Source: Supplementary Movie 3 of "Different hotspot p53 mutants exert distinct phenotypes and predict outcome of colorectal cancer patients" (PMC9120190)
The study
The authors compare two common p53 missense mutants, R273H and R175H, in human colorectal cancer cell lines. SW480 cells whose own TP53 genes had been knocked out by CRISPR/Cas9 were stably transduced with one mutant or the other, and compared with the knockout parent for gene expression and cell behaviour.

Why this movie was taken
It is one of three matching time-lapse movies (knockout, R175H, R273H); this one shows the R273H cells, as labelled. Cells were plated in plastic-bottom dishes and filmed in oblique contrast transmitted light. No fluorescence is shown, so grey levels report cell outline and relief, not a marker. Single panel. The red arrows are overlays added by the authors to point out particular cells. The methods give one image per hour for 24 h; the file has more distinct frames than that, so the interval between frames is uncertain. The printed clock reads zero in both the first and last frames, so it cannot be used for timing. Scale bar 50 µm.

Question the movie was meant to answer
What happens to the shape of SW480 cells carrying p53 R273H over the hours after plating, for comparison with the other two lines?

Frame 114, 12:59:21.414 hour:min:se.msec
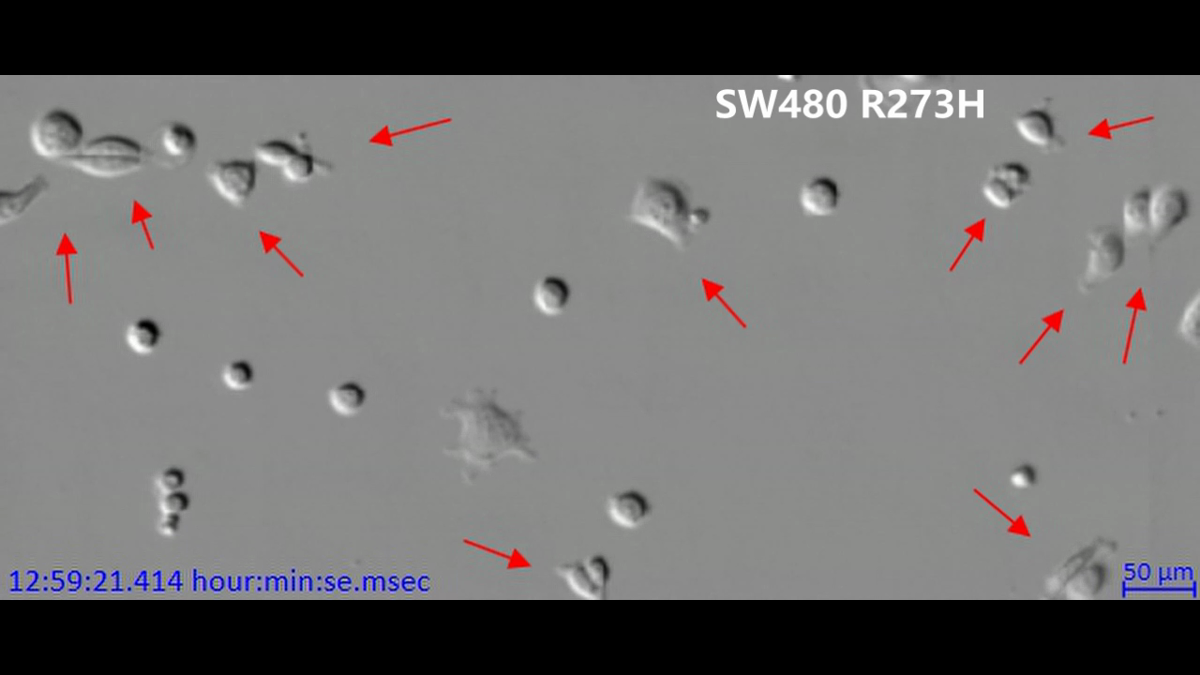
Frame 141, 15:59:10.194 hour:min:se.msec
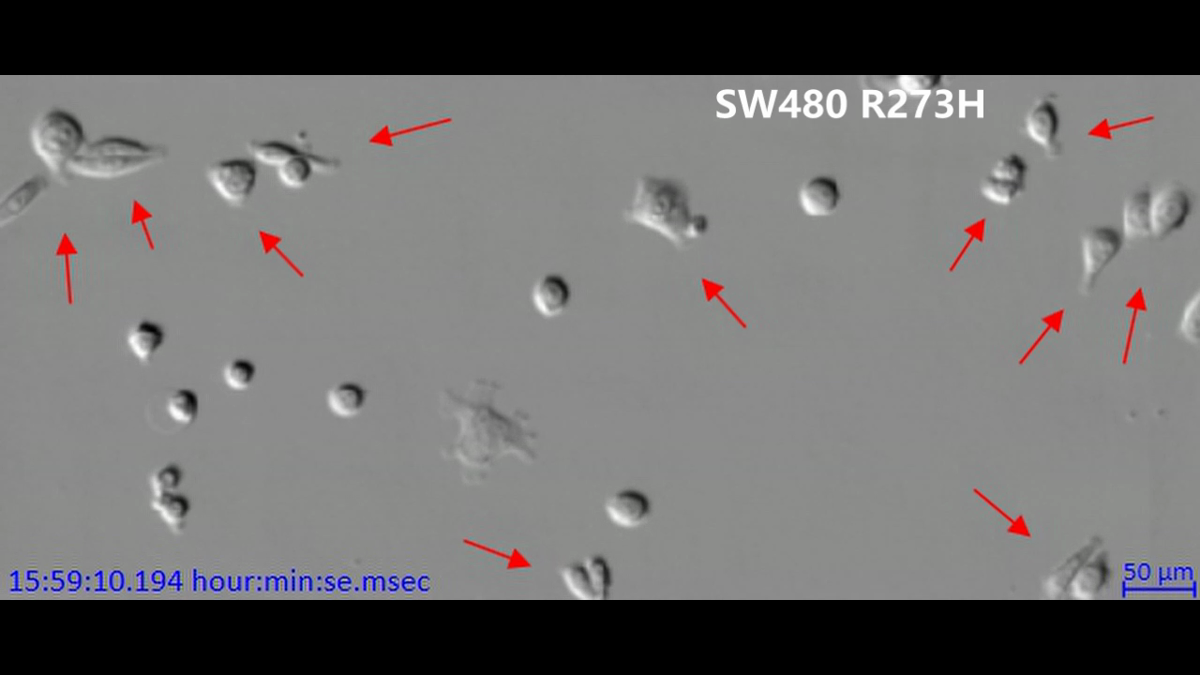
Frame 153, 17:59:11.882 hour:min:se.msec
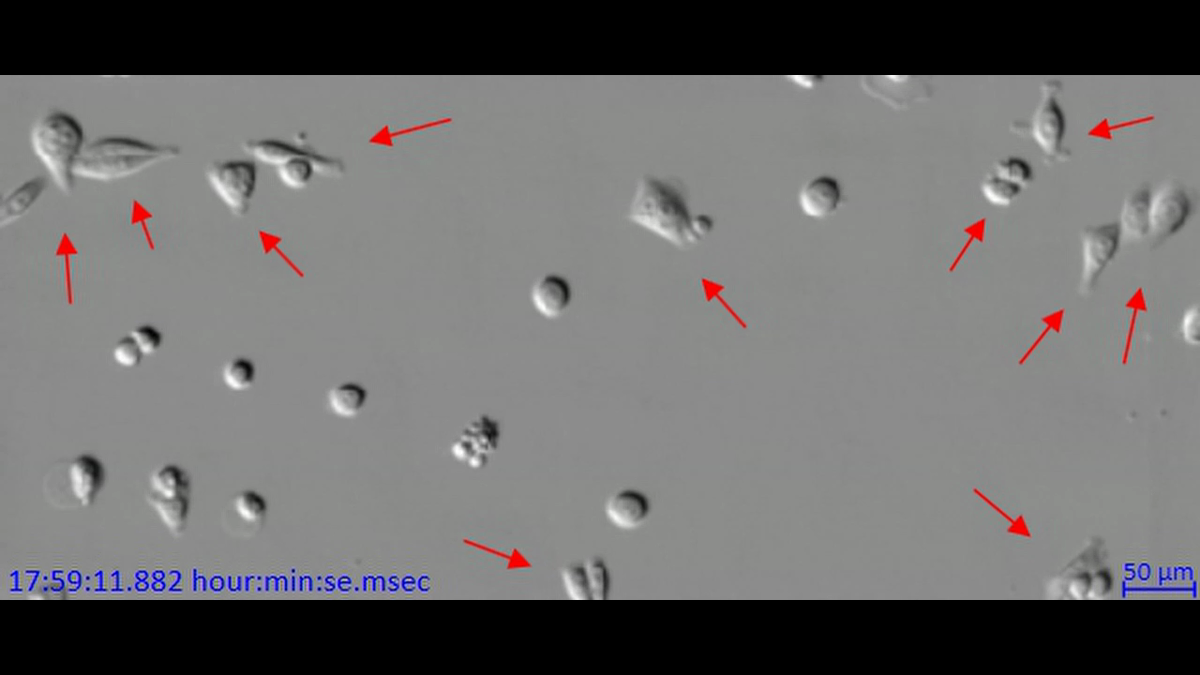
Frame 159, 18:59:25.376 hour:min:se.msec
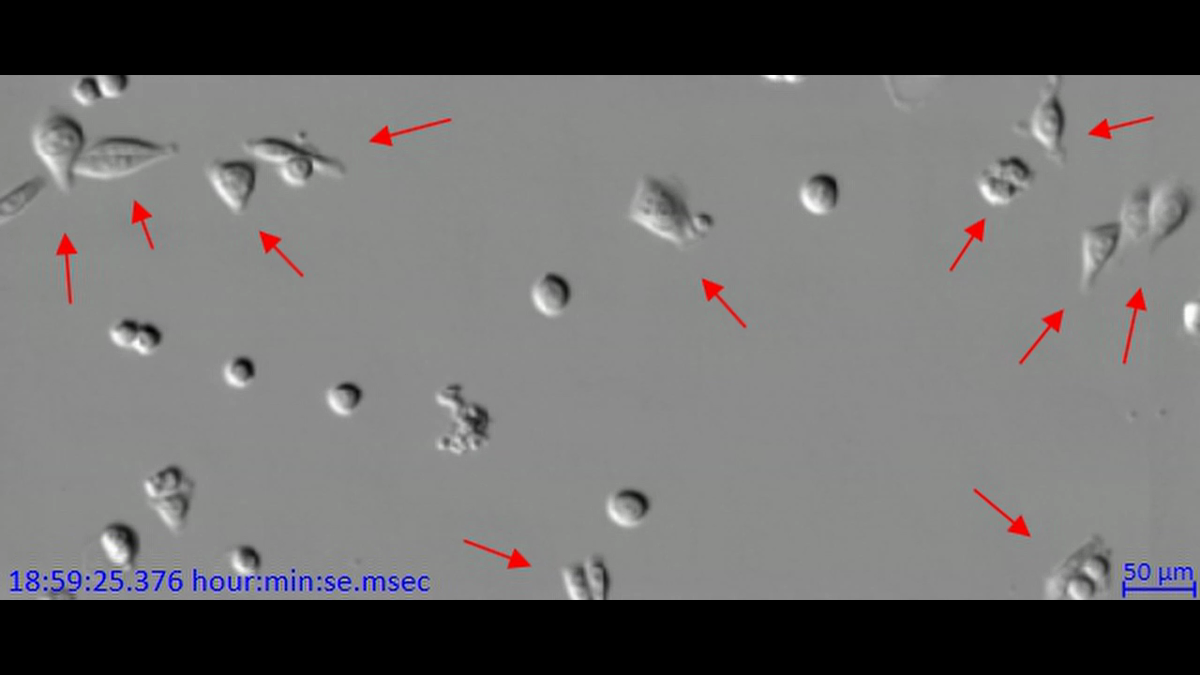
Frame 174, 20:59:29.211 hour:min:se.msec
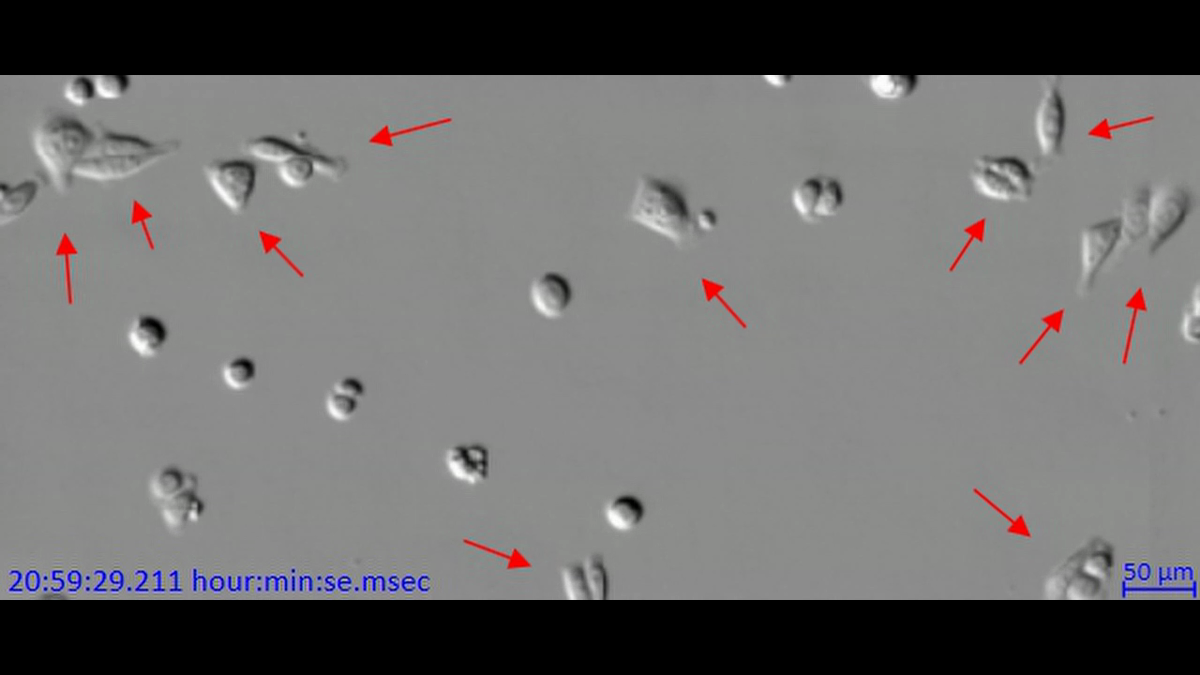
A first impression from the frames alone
Cells that stayed spherical for hours give rise to spreading daughters soon after division. Frames: the sphere between the polygon and the lens is round and unspread for about 19 h. It becomes two bodies at the 20 h image, and by 23-24 h the pair is a pointed, seamed oval. The sphere left of the central cell follows a similar course into a seamed oval, and the lower-left pair (divided by about 9 h) becomes a flattened kite by 19 h. Two spheres that do not visibly divide stay unspread to the end on the same plastic. The substrate alone therefore does not explain why some stay round. Inference: mitotic exit, or the new cell-cell contact it creates, releases a block to spreading. If so, line differences in 'spreading' could partly be differences in division. Small numbers, and the lower-left pair took many hours.

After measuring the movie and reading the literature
Round cells often flatten soon after dividing
In one film, 8 of 10 dividing R273H colon cancer cells that had been round flattened afterwards (5 of 10 on a line-blinded look within about four hours), but this was rare in R175H cells, so division alone is not enough, and whether it causes flattening was not tested.

No experiment here blocks mitosis, so whether division causes spreading is untested; and on my strictest count the effect is not distinguishable from none.

Freshly plated SW480 cells settle as spheres, and some stay spherical most of a day. The first reader noticed R273H spheres that flattened only after dividing. The pixels bear this out. The film has 25 hourly images; the rest are repeats. The sphere between polygon and lens is round through 19 h, two bodies at 20 h, and a seamed oval by 24 h with 1.65 times its old footprint, above the 1.26 expected of two spheres. The second example is marginal and the third took ten hours. Two undivided spheres stay round while growing.

Following every usable founder widens the picture. In R273H, 8 of 10 dividing lineages spread: 0.19 per hour after division against 0.030 before. Removing four late or marginal cases gives a ratio of 2.5 with an interval of 0.4-9.6. Seven of 19 founders spread with no observed division, and one daughter stayed round for 16 h beside its spread sister.

The knockout film repeats the pattern more weakly: 5 of 10. Its clearest sphere waits 19 h, divides and throws out lamellae within an hour. In R175H, none of 11 isolated lineages spread. A crowded cluster that I had left out contains at least one spread cell many hours after division, giving about 1 of 14, and its post-division rate is no higher than that of undivided cells. A shuffled, line-blinded rescoring gave 5/10, 3/10 and 0/11; only R273H against R175H is significant (p 0.012), and I had seen the cells before.

Division is therefore neither required nor enough. Contact is not enough either, since touching pairs stayed round for 11 h and more. The modest reading is that early after division is a favourable time to spread for cells already able to do so. Equally, healthy cells may simply both divide and spread; some mothers began flattening before mitosis.

The suggestion that line differences reflect division number finds no support: counts are similar, and published S-phase fractions do not differ. The paper scores aspect ratio above 1.8 across the population (Fig. 5b), and I found no lineage analysis. In its RKO data R175H is not below knockout, so the contrast may not be general. Oncogene-dependent respreading after mitosis is known. What remains new is first spreading after division in cells round since plating, in one field per line.

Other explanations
1. Selection: cells that divide are the healthy or already priming ones. For: pre-mitotic flattening in M2, M6, K13; the smallest sphere M16 never divides. Against: M7, M17 and K1 are round to the last pre-mitotic image; R175H cells divide readily yet rarely spread. About 35%. Not separable without a mitotic block.
2. Scoring or geometry: two bodies look larger and longer. Explains up to 1.26-fold area, could account for M17 and M20, not M3, M7, K1 or K13. Strict intervals include one (R273H 0.4-9.6; KO 0.5-71); blinded counts are lower than mine. About 25% for the whole effect.
3. Time since plating. For: KO divisions cluster at 18-24 h. Against: R273H lineages dividing at 4, 5 and 8 h spread soon after; 4-hour clock-matched comparison keeps the direction, on very few undivided events. About 10%.
4. New cell-cell contact. Against as sufficient: M9 touches from 0 h, unspread for 11 h; H8 touches most of 24 h; R175H daughters touch and stay round. For: the one late R175H spreader sits in a cluster. About 10%.
5. Line differences in spreading caused by division number. Against: 10/19, 10/19 and 11/22 founders scored as dividing (a few late or messy KO divisions omitted); published S-phase fractions do not differ. About 5%.

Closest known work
Nearest: PMC7614879 (opened; Ganguli 2023). Metaphase and combined daughter areas measured; Ras speeds post-mitotic respreading in MCF10A; mitotic cells replated from suspension also divide and spread. Same: oncogene-dependent spreading of daughters. Differs: minutes, Ras, mothers mostly spread before mitosis. Left as new: cells round since plating that first spread after division, with a difference between p53 lines.
PMC10104879 (opened): mitotic HeLa cells cannot reinforce new integrin bonds or spread; daughters spread after division. Differs: the block is mitotic, here cells are round through a long interphase.
PMC6122981 (opened): CDK1 controls adhesion area, rising G1 to S, falling in G2. Differs: spread HeLa/U2OS cells.
PMC10165398 and PMC11379671 (abstracts only): rounding in interphase; SW480 subpopulations.
No paper found in 10 searches follows never-spread cells through first division by p53 genotype.

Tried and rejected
Combined footprint as sole criterion: rejected, since R175H doublets reach 1.3-1.7 and neighbours merge. Contact as sufficient trigger: rejected (M9, H8, H22). Division number as cause of line differences: not supported. My first claim that no R175H lineage spreads after division: withdrawn as too wide. Tracing the lower-left cluster shows cells from two earlier divisions (about 3 and 9 h); at least one has a spread fringe at 18 h and from 22 h; H10 divided about 9-10 h and stayed unspread. Lineage identity within the cluster is uncertain. Relief contrast separates only clear spreaders: M6 and M2 stay near 1.0-1.1 and K13 is 0.80, overlapping R175H (0.89-0.93). M8, M5, M14 and debris were excluded; K5 was censored when it left.

